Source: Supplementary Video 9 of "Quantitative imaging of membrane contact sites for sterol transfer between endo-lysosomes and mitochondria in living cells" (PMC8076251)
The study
The authors use fluorescence microscopy, soft X-ray tomography, distance analysis and particle tracking to study the spatial relationship between mitochondria and late endosomes/lysosomes carrying NPC2, a soluble sterol-binding protein, in human skin fibroblasts.

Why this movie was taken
It is one of several cropped regions from time-lapse recordings of live fibroblasts from a Niemann-Pick C2 patient (NPC2-deficient). Cells were given 100 nM Alexa546-labelled NPC2 for 72 h, which marks endo-lysosomes (red), and MitoTracker Green for 30 min, which marks mitochondria (green). Yellow is where the two colours overlap. Imaging was on a spinning disk confocal microscope (60x oil objective) at 37 °C and 5% CO2, one image per second for 3 min (180 frames). Left part: the cropped region, with a white box. Right part: the boxed area enlarged. No clock or scale bar is visible in the frames supplied.

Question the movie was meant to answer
How do the labelled endo-lysosomes in the boxed area behave over time, relative to the mitochondrion and to one another?

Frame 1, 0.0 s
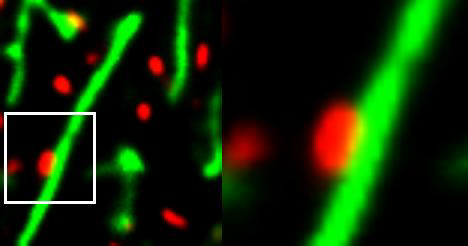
This is the cytoplasm of a skin fibroblast lacking its own NPC2, a small soluble protein that normally picks up cholesterol inside late endosomes and lysosomes and passes it to NPC1 in their membrane for export. Without NPC2, cholesterol accumulates there. The cell has taken up Alexa546-NPC2 by endocytosis for 72 h, so the labelled vesicles are endo-lysosomes that received the missing protein, while MitoTracker Green shows the mitochondria. In other cells, endo-lysosomes travel along microtubules on kinesin and dynein, fuse or touch transiently, and form contacts with mitochondria that can pass on lipids or calcium and help mark fission sites. The movie tests whether such an association lasts and what nearby vesicles do meanwhile.

At the start, one NPC2-filled endo-lysosome lies against the flank of a long, unbranched mitochondrion, their signals overlapping only in a narrow strip along the facing sides. That suggests apposition rather than engulfment, but light microscopy blurs gaps of up to about 200 nm, so a true membrane contact is unproven. A second, dimmer endo-lysosome sits a short way off, on the side away from the mitochondrion; it probably holds less NPC2 or lies partly out of focus. Most endo-lysosomes nearby are clear of mitochondria, so close pairing is not the rule here. One frame cannot show whether this pair is tethered or merely passing.

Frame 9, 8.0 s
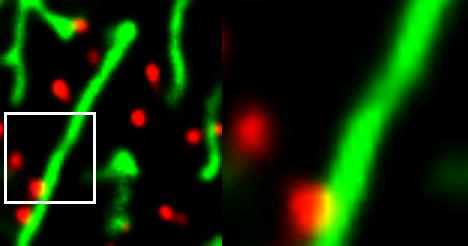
The mitochondrion-associated endo-lysosome probably divides here, and its parts travel along the mitochondrion. For the first 5 s it stays elongated and pressed against the mitochondrion's flank, barely moving. By 7 s a smaller, rounder vesicle holds that flank and a second NPC2-filled vesicle lies just beyond it on the same side. The loss of size as the partner appears favours fission, although two vesicles too close to resolve, or one rising into focus, could look the same. By 8 s both have moved further the same way, farther than the slight shift of their surroundings, probably pulled by motors on a microtubule running beside the mitochondrion.

The upper vesicle keeps its overlap while sliding, so any tether is not fixed to one mitochondrial site. The mitochondrion bends slightly but stays intact.

The separate neighbour brightens, dims and brightens again without joining the pair, so its initial dimness was probably focus rather than low NPC2.

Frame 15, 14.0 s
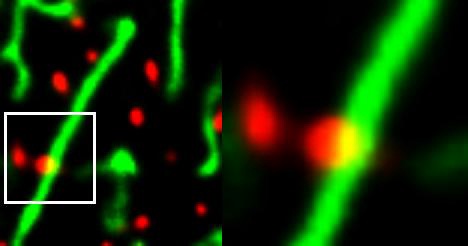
The two vesicles now separate in opposite directions. The mitochondrion-associated endo-lysosome reverses and moves about one and a half of its own diameters back along the mitochondrion between 8 and 11 s, far more than the slight drift of its surroundings, then pauses. Its partner continues the other way and leaves the area by 11 s. Independent motion shows they are now separate organelles, consistent with fission but not proving it. The reversal probably reflects a switch between kinesin and dynein on the same track.

A further, dim NPC2 vesicle appears on the mitochondrion's opposite side at 9 s, and at 10 s a narrow bridge crosses the mitochondrion between it and the associated vesicle. Faint NPC2 signal stays on that far flank through 14 s, so the newcomer probably docks, passing over or under the mitochondrion, although a vesicle rising into focus could look the same.

The associated vesicle overlaps the mitochondrion throughout, so the association survives a reversal. A sliding tether or simple confinement beside a shared microtubule could explain this.

Meanwhile the neighbour, or another vesicle replacing it, almost leaves the boxed area at 9 s, returns, and from 11 s closes on the paused vesicle. By 14 s it is elongated, with faint NPC2 signal in the gap. That could be a thin tubule or merely blur from two nearby vesicles; they have not fused.

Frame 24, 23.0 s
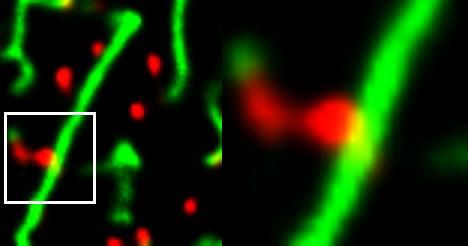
The two endo-lysosomes hold their positions for about 8 s, then appear to begin a closer interaction. From 14 to 22 s they stay roughly the same distance apart, and the associated vesicle keeps its edge on the mitochondrion as both drift slightly with their surroundings, so pausing has replaced sliding. A narrow NPC2-containing neck fills the gap at 21 s, thins at 22 s, and at 23 s returns more strongly as the neighbour abruptly dims and bends toward its partner. A tubule or narrow fusion neck carrying NPC2 could explain this, but so could stretching, defocus or blur; the separate bodies show no complete merger. Faint NPC2 signal also lingers on the mitochondrion's far flank for most of this time, so the vesicle that arrived there probably remains docked.

From 15 s a faint mitochondrial tip lies at the neighbour's far end, so this vesicle may also have a mitochondrial contact.

Outside the box, a mitochondrion apparently shoots through between 16 and 18 s and is gone by 19 s, briefly overlapping an endo-lysosome that stays behind. Overlap alone therefore does not show tethering. Nor does staying put: a free endo-lysosome above the box has kept within one of its own diameters since the start without touching a mitochondrion.

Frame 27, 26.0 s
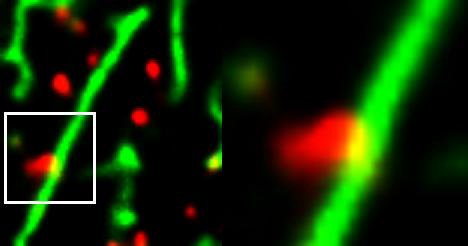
The neighbouring endo-lysosome is drawn onto the mitochondrion-associated one, and within 3 s the two become a single NPC2-filled body at this resolution. The neighbour does the moving: at 24 s it is dim and joined to its partner by a broad bridge, at 25 s only a tapering extension remains, and by 26 s the gap has gone. The associated vesicle merely drifts with its surroundings and keeps its overlap with the mitochondrion, so that association survives the encounter.

Fusion is plausible and would let the vesicles share NPC2, but the joint body is still wedge-shaped and dimmer at its far end. Tight docking or a transient kiss could look the same, and whether they part again will help decide.

The mitochondrial tip at the neighbour's far end stays behind, which weakens the idea of a firm contact there. A faint NPC2 thread still reaches toward it at 25 s, then leaves weak signal on the tip, perhaps a severed tubule remnant or a separate out-of-focus vesicle.

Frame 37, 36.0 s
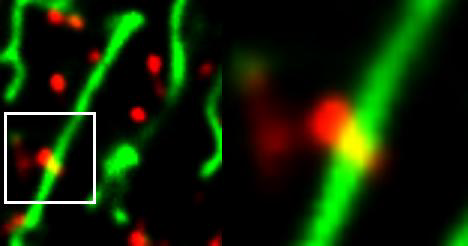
The endo-lysosome pair comes apart again, so the merger at 26 s was not a lasting complete fusion. By 28 s the neighbour is a distinct body joined to its partner by a thin bridge. At 29 s it stretches toward the mitochondrial tip, by 31 s the link is broad again, and from 33 s the neighbour is dim and nearly detached. Repeated docking or kiss-and-run fits best. The dimming does not prove that NPC2 was transferred, because defocus would look the same and the partner does not clearly grow. The neighbour's repeated reach to the tip makes a contact there more plausible than I allowed at 26 s.

The associated vesicle keeps its mitochondrial contact. The faint NPC2 signal on the mitochondrion's far flank, present after 10 s, had vanished by 27 to 30 s; from 33 s the overlap widens across the mitochondrion, and by 34 to 36 s stronger signal emerges again on that flank while the main body looks smaller. An extension, or the small vesicle that docked there earlier, probably passes over or under the mitochondrion, which remains continuous, so there is no sign of fission.

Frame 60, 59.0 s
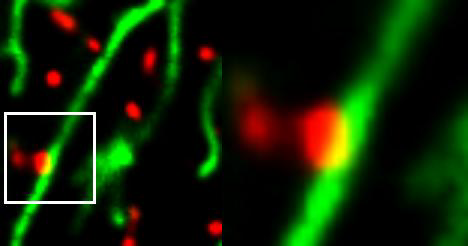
The associated endo-lysosome reaches across the mitochondrion until 58 s and then draws back within a second. Its NPC2 signal extends to the opposite flank through 48 s, shortens by 51 s, swings further up the mitochondrion from 53 s and protrudes furthest at 56 s. At 59 s the body is compact and overlaps only the near side. Return into one body favours a flexible extension, or a small attached vesicle, over a separate vesicle merely passing across. Lasting apposition despite such reshaping is compatible with a mobile tether, though confinement remains possible. The mitochondrion stays continuous.

The neighbour keeps making and breaking its link. A broad NPC2 bridge at 40 s thins by 44 s as the vesicle shifts toward the mitochondrial tip, and at 45 s both form one tapering rod. The link is gone at 48 s, yet at 57 to 58 s the neighbour again stretches into a bright rod joined to its partner and reaching toward the tip, before shortening at 59 s. That supports repeated transient docking, with NPC2 transfer still unproven.

Beyond the box, the same mitochondrion's upper end lengthens from 51 s and reaches the adjacent mitochondrion by 59 s, probably pulled along a microtubule. Fusion cannot be judged from this overlap.

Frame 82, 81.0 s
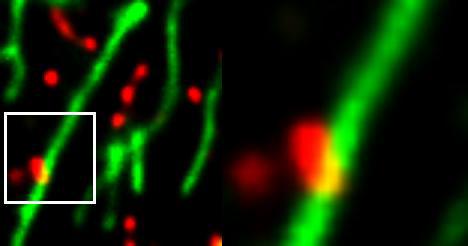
The neighbouring endo-lysosome swings beside its partner without lasting merger. It is joined by a narrow NPC2-containing neck at 66 to 68 s while angled toward the mitochondrial tip, then swings away from the tip by roughly 40 degrees, always on the partner's side facing away from the mitochondrion. A faint bridge returns at 77 s, and by 81 s it stands apart. Staying near through this swing suggests a flexible link or shared track, though blur could mimic the bridge. It also leaves the fading mitochondrial tip, again weakening the case for a lasting contact there. A separate dim NPC2 vesicle appears beside that tip at 66 to 69 s and is only intermittently visible afterwards.

The associated endo-lysosome shifts about half its length along the mitochondrion, and by 77 to 81 s overlap is concentrated at its lower end while its upper body pulls away. A localized tether could act as a pivot here, though tilting would look similar.

The mitochondrion's upper end draws back from the adjacent mitochondrion by 63 s and becomes blunt, so the meeting at 59 s produced no lasting fusion. Elsewhere, another endo-lysosome pair is also bridged by NPC2 signal, so such links are not unique to the boxed pair.

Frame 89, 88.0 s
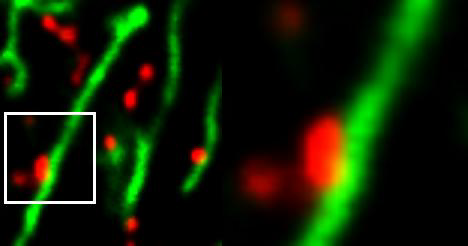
The associated endo-lysosome stays on the mitochondrion but eases its lower end back from it. Through 87 s its NPC2 signal overlaps the mitochondrion mainly at that end, even as the body stretches and shortens, which supports the pivot idea. By 88 s it is a smoother oval with only a narrow strip of overlap along the near flank. The contact is therefore probably adjustable rather than a fixed patch, though a small tilt or mitochondrial shift could contribute.

The neighbour stays dim and separate at about the same distance, with only haze between them, so neither another merger nor NPC2 transfer is evident.

Other endo-lysosomes behave differently. One runs about three and a half of its diameters alongside the right-hand mitochondrion between 83 and 85 s, probably motor-driven, then pauses on it through 88 s. Another leaves a row of vesicles and overlaps a nearby mitochondrion at 87 s. New encounters thus do form, but two seconds of overlap cannot distinguish tethering from a stop on a shared track.

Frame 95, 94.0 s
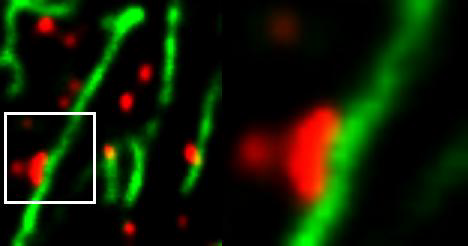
The associated endo-lysosome spreads along the mitochondrion's flank while its neighbour renews a bridge to it. Overlap widens along almost its full length at 90 s, narrows at 91 s, and by 94 s the body has lengthened into a crescent following the mitochondrion. One second of wide overlap could be slight movement between colour exposures, but the loss of the lower-end bias weakens the single-pivot idea. Several tethers or simple confinement beside the mitochondrion would both fit.

The neighbour swings up beside its partner's middle. At 92 to 93 s the partner bulges to a point toward it and NPC2 signal bridges the gap, suggesting a membrane link under tension more strongly than blur alone. By 94 s the bulge has relaxed and the bridge faded, without merger.

The endo-lysosome that stopped on the right-hand mitochondrion remains there throughout, making a brief pass less likely. Above the box, an elongated NPC2-filled body resolves into two spots, possibly by fission.

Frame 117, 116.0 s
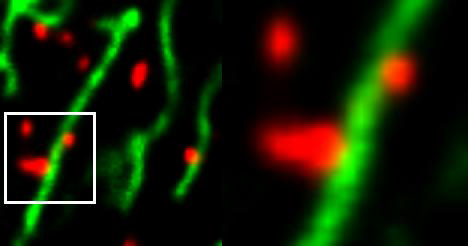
The mitochondrion-associated endo-lysosome probably divides, and its daughter crosses the mitochondrion. From 101 s its upper part stands away while overlap remains at the lower end, shrinking to a thin rim at 104 to 107 s before recovering; that revives the pivot idea I weakened at 94 s but also shows the contact nearly lost. Between 110 and 111 s the upper part becomes a separate round NPC2-filled vesicle overlying the mitochondrion, and by 114 s it lies further up, on the opposite flank. The parts together keep almost all the signal of the parent, which favours fission over an arriving vesicle, perhaps by motors pulling on a tethered body. At 116 s faint NPC2 signal still spans the gap along the mitochondrion, so a thin link may remain.

At 103 to 108 s a faint NPC2 thread also runs from the body's upper end toward a dim vesicle above it, which then brightens and stands clear.

The neighbour's bridge thins at 101 s and broadens at 104 to 105 s. By 116 s neighbour and partner form one wedge, still touching the mitochondrion at its inner end. Given the earlier separations, this may be docking or partial fusion.

Between the mitochondria above the box, two endo-lysosomes similarly converge into one elongated body by 109 to 112 s, which is compact by 116 s. The endo-lysosome on the right-hand mitochondrion stays put, which fits tethering or a long pause.

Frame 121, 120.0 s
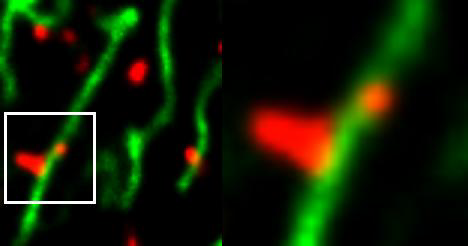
A third endo-lysosome probably joins the mitochondrion-associated pair. At 116 s it stands apart above the pair's outer end. It moves closer at 117 s, fades to a weak trail reaching that end at 118 s, and leaves only a faint bump by 119 s. By 120 s the outer end is bright and tilted toward where the newcomer came from. The joint body gains about as much NPC2 signal as the newcomer loses, which favours docking or fusion over simple loss of focus, though bright pixels are saturated and the match is rough.

The small vesicle that crossed the mitochondrion reverses, mainly between 116 and 117 s, and by 118 s lies over the mitochondrion nearer the pair. Faint NPC2 signal fills the gap between them along the mitochondrion, brightest at 119 to 120 s. That makes recoil of a remaining thin link as plausible as the earlier motor switching, although at this short distance blur contributes.

The pair's overlap vanishes at 119 s just as the small vesicle's increases. A slight sideways shift of the mitochondrion between colour exposures would produce both, so this is not evidence of detachment; by 120 s the overlap is back.

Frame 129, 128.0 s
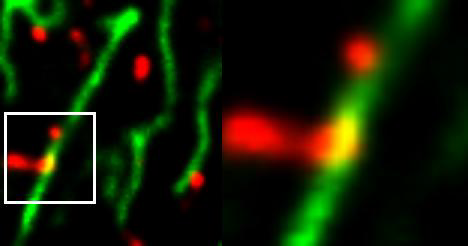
The joined body comes apart again, and its inner part stays on the mitochondrion. It is still one wedge at 121 s, when a faint NPC2 spot appears at the box edge beside its outer end; one second later the body has lengthened by about half, so a further vesicle probably docks there. By 123 s a narrow neck separates a large outer body from a smaller endo-lysosome overlying the mitochondrion. The link is broken or unresolved at 125 s, broad again at 127 s and thin at 128 s as the outer body draws away. Docking with repeated necks fits best, though fused bodies may be dividing again. The inner part's hold while the outer retreats favours a tether, although it briefly shifts up and across the mitochondrion at 125 s, so the hold is mobile.

The small vesicle runs up the mitochondrion between 120 and 121 s, trailing a thin NPC2 thread toward the pair. The thread is gone at 122 to 123 s and returns faintly from 124 s. The vesicle recrosses to the pair's flank by 124 s and is nearly free of mitochondrial overlap by 128 s.

The endo-lysosome on the right-hand mitochondrion disappears from its place between 125 and 126 s, and a bright one lies about two diameters closer to that mitochondrion's tip. It may have made a fast run, but a dim vesicle was already moving near there from 120 s, so the two could also have merged or exchanged focus; the fixed tether is weakened, not excluded.

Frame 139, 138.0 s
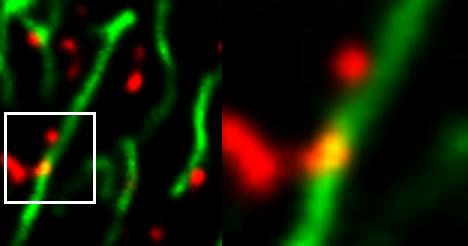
The inner endo-lysosome holds its place on the mitochondrion while the outer body pivots at the far end of a thin link. From 130 to 136 s the inner vesicle's NPC2 signal spans nearly the mitochondrion's full width, and by 138 s it bulges back toward the near flank. The outer body tilts at 131 s, shortens at 133 s and is elongated again by 138 s, yet faint NPC2 signal bridges the gap throughout. A link lasting about 10 s through such turning favours a flexible membrane neck over chance blur, but continuity and NPC2 transfer remain unproven.

The small vesicle stretches a faint tail along the mitochondrion toward the inner vesicle at 130 to 131 s, rounds up by 133 s and by 138 s lies clear of the mitochondrion. The faint NPC2 thread between the two nevertheless persists through these seconds, strongest at 136 s, so the small vesicle may stay linked to its neighbour even as its own mitochondrial overlap is lost. A tubule fits, though unresolved small vesicles could fill the gap.

The endo-lysosome near the right-hand mitochondrion's tip stays there. Above the box, the compact body formed around 112 to 116 s lengthens, and by 138 s a small dim vesicle lies beyond it, suggesting fission or undocking.

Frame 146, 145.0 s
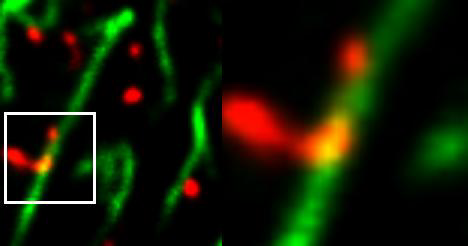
The long-lived link now swings into line with the outer body, while the inner endo-lysosome keeps its hold on the mitochondrion. The outer body bends near its middle at 140 s, straightens, and by 145 s has turned to point along the link, tapering into a shorter, brighter NPC2-containing neck. A neck that follows this rotation fits a flexible membrane connection under pull better than chance blur, though NPC2 flow through it remains unproven.

The inner vesicle extends along the mitochondrion, faintly at 143 s and more clearly by 145 s, toward the small vesicle, which drifts back to the near flank and is flattened against it by 145 s. The thread between them, almost lost at 139 to 140 s, strengthens again by 145 s, so the two may be drawing on the same tubule.

The endo-lysosome at the right-hand mitochondrion backs up by more than one diameter between 137 and 140 s, then moves about one and a half diameters tipward by 144 s. Reversals of this size favour motor-driven runs and pauses over fixed tethering. Above the box, the larger body rounds up as its gap from the dim vesicle widens, confirming their separation but not whether it began as fission.

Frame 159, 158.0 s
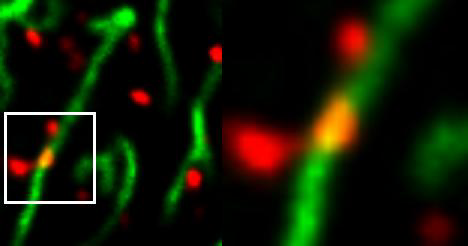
The inner endo-lysosome keeps its hold on the mitochondrion while the outer body turns beneath it and their link weakens. From 147 to 154 s the inner vesicle shifts back and forth across the mitochondrion. The outer body meanwhile swings down and becomes more compact, still bridged at 152 to 154 s. By 158 s the inner vesicle has moved up by part of its length and lies stretched along the mitochondrion, leaving only a faint, tapering bridge. Sliding without losing overlap fits a mobile tether or confinement beside the mitochondrion. The bridge probably is a membrane neck thinning under pull, but blur could contribute, and complete separation or NPC2 transfer is not shown.

The small vesicle moves up the near flank by 147 s and mostly stays there, widening its distance from the inner vesicle, so its flattened contact at 145 s was brief. The thread between the two lengthens with the gap rather than breaking, and at 149 s it carries a small bright bead midway. A link that stretches in this way favours a membrane tubule over blur, though it is too thin here to prove continuity. A dim endo-lysosome enters the box on the mitochondrion's other side by 154 s without joining the group.

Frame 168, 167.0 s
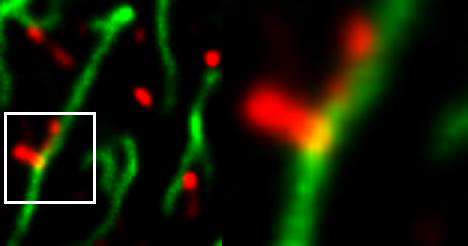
The weakened link recovers, and the outer endo-lysosome is drawn back onto the inner one while the latter stays on the mitochondrion. The faint bridge becomes a defined NPC2-containing neck at 161 s, broadens at 162 s, narrows at 164 s and disappears into one rod-shaped body by 166 to 167 s. The thinning at 158 s therefore did not lead to lasting separation. Renewed docking or partial fusion fits, but full fusion and NPC2 transfer remain unproven. The rod's inner end keeps a smaller overlap, and the mitochondrion bends slightly there by 167 s, perhaps from pull through a tether.

The thread between the small vesicle and the inner one, faint for many seconds, brightens at 160 to 161 s and stays stronger to 167 s, when a dim bead lies along it. A tubule linking all three is now the likeliest reading, because the gap is too wide for blur alone, though a file of small vesicles could look similar.

Above the box, a thin NPC2 thread spans several vesicle diameters between two endo-lysosomes at 163 to 164 s, then thickens toward one end. That gap too is long for blur and supports tubules, although a fast-moving vesicle could leave a streak.

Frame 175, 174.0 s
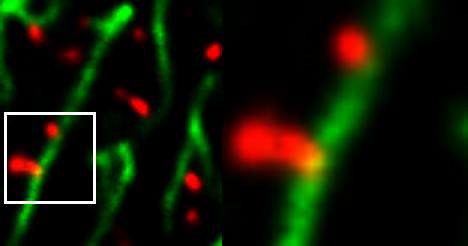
The joined endo-lysosomes keep opening and closing their connection without settling into one organelle, while the inner one holds the mitochondrion. The rod becomes a dumbbell with an NPC2-containing neck at 168 to 169 s, closes into a wedge at 170 s, shows two lobes at 172 s, closes again, and by 174 s is two broadly touching bodies divided by a faint dip. This argues against completed fusion at 167 s and favours sustained docking or partial fusion. NPC2 transfer remains unproven. The inner end slides slightly down the mitochondrion with its overlap, and the mitochondrion's slight bend there persists, which fits a mobile tether under pull.

The thread to the small vesicle fades at 169 s and is gone from 171 s as the vesicle rounds up. After more than 40 s of nearly continuous faint signal, this looks like a tubule that retracts or breaks; endolysosomal tubules containing luminal cargo do both in rat kidney fibroblasts (PMC5026700).

Above the box, the tapering endo-lysosome likewise shrinks to a dim spot by 170 s, while another extends a faint process from 172 s. Beneath the right-hand endo-lysosome, a small vesicle that had stood apart a few seconds earlier is joined to it by a dim tail at 167 to 168 s and stands clear again from 169 s, so docking and release fits better than budding.

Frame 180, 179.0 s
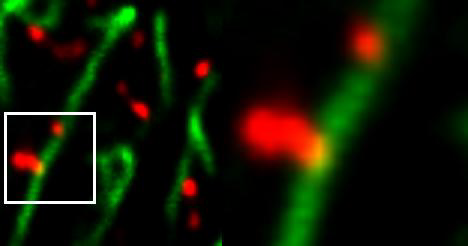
The two endo-lysosomes end the recording still docked, with the inner one on the mitochondrion, and still without settling into one organelle. Their junction is broad at 175 s, narrows to a neck at 176 s, partly fills at 177 s, dips again at 178 s and closes into one short wedge at 179 s. Repeated reopening within seconds favours docking or a small, flexible fusion pore over full fusion, although tilt and blur could alter the dip, and NPC2 transfer remains unproven. The inner end's overlap persists here, so NPC2-filled endo-lysosomes have stayed beside this stretch of mitochondrion for nearly the whole three minutes of sliding and reshaping. A mobile tether would explain that, but free endo-lysosomes elsewhere in this cell also stayed within one diameter for about a minute or more, so slow movement alone does not require one.

The small vesicle runs more than one diameter up the mitochondrion by 177 s, then returns most of the way by 179 s. With no NPC2 thread left to pull it back, motor switching is the simpler explanation.

Above the box, a dim endo-lysosome stretches into a curved NPC2-containing process that from 176 to 178 s bends toward a small dim vesicle and by 179 s nearly reaches a brighter neighbour on its other side. Its persistence favours a tubule over a motion streak.

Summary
In these NPC2-deficient fibroblasts, endo-lysosomes loaded with endocytosed Alexa546-NPC2 move, dock and reshape beside mitochondria. One stays against a long mitochondrion while its neighbours come and go. It probably divides at 7 s, then slides and reverses along the mitochondrion by 11 s, suggesting motors on a shared microtubule. A dim vesicle docks from the mitochondrion's far side at 10 s, and NPC2 signal reaches across the mitochondrion again until 58 s. A neighbour merges with the associated vesicle at this resolution at 26 s but separates by 28 s, then repeatedly bridges, swings and detaches. The associated vesicle lengthens along the mitochondrion at 94 s and probably divides again at 110 to 111 s; the daughter crosses the mitochondrion by 114 s and seems to stay linked by a faint NPC2 thread, nearly continuous from 124 to 168 s. A third vesicle apparently joins at 117 to 120 s, and a fourth probably at 122 s. From 123 s an outer body pivots on an inner one through necks that thin, broaden and close, and they end docked at 179 s. The mitochondrion bends slightly but never visibly divides. Transient docking with thin tubules explains the endo-lysosomes best; a mobile tether to the mitochondrion is plausible, but true contact and NPC2 transfer remain unproven.

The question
The movie answers this partly. It shows that endo-lysosomes descended from or joined to the first one remain beside the boxed mitochondrion for almost three minutes, through sliding and reshaping (0, 36, 94, 145 and 179 s), while others approach, link and separate (26, 28, 81, 123 and 166 to 179 s). The overlap shrank to a thin rim at 104 to 107 s and was lost at 119 s, returning by 120 s; the latter could reflect movement between colour exposures. The movie cannot establish a membrane tether, because gaps below about 200 nm are blurred, and because endo-lysosomes away from any mitochondrion also stayed within one diameter for 59 and 81 s. For comparison, contacts in human neurons lasted 88 s on average (PMC7985376), so three minutes would be long but not extraordinary. Nor can it distinguish docking from brief fusion: the joint body gained roughly the NPC2 signal the third vesicle lost, but the contents were never followed separately. Vesicle identity also becomes uncertain after the apparent divisions and mergers around 111 to 122 s.

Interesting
First, NPC2-containing threads link endo-lysosomes in several places: along the boxed mitochondrion from 124 to 168 s, and above the box at 163 to 164 s and 176 to 179 s. They could be tubules that exchange cargo or recycle membrane; tubules from endolysosomes in other fibroblasts often retract and sometimes break off (PMC5026700). I am moderately confident; membrane labelling with super-resolution imaging, and photoactivating NPC2 in one vesicle, would test continuity and transfer.

Second, the repeated docking and release happens beside a mitochondrion. In other cells, tethered lysosomes rarely fuse and instead untether, driven by Mid51 and Fis1 on the mitochondrial surface, which promote Rab7 GTP hydrolysis (PMC9437119). Whether that acts here is a guess, since links also form and break above the box, away from the boxed mitochondrion. The sliding vesicle, sometimes held at one end (77 to 81 s and 101 to 109 s), may equally be confined by a shared microtubule. Confidence is low; depleting Fis1 or tether proteins and depolymerizing microtubules would separate these.

Third, a compact mitochondrion beside the box at 0 s appears as parallel arms at 94 s, a hook at 145 s and a loop at 179 s. It may be unfolding, or its ends may be meeting. The shape change is fairly certain, but its cause is not, because focus contributes; fast volumetric imaging and matrix photoactivation would test continuity.

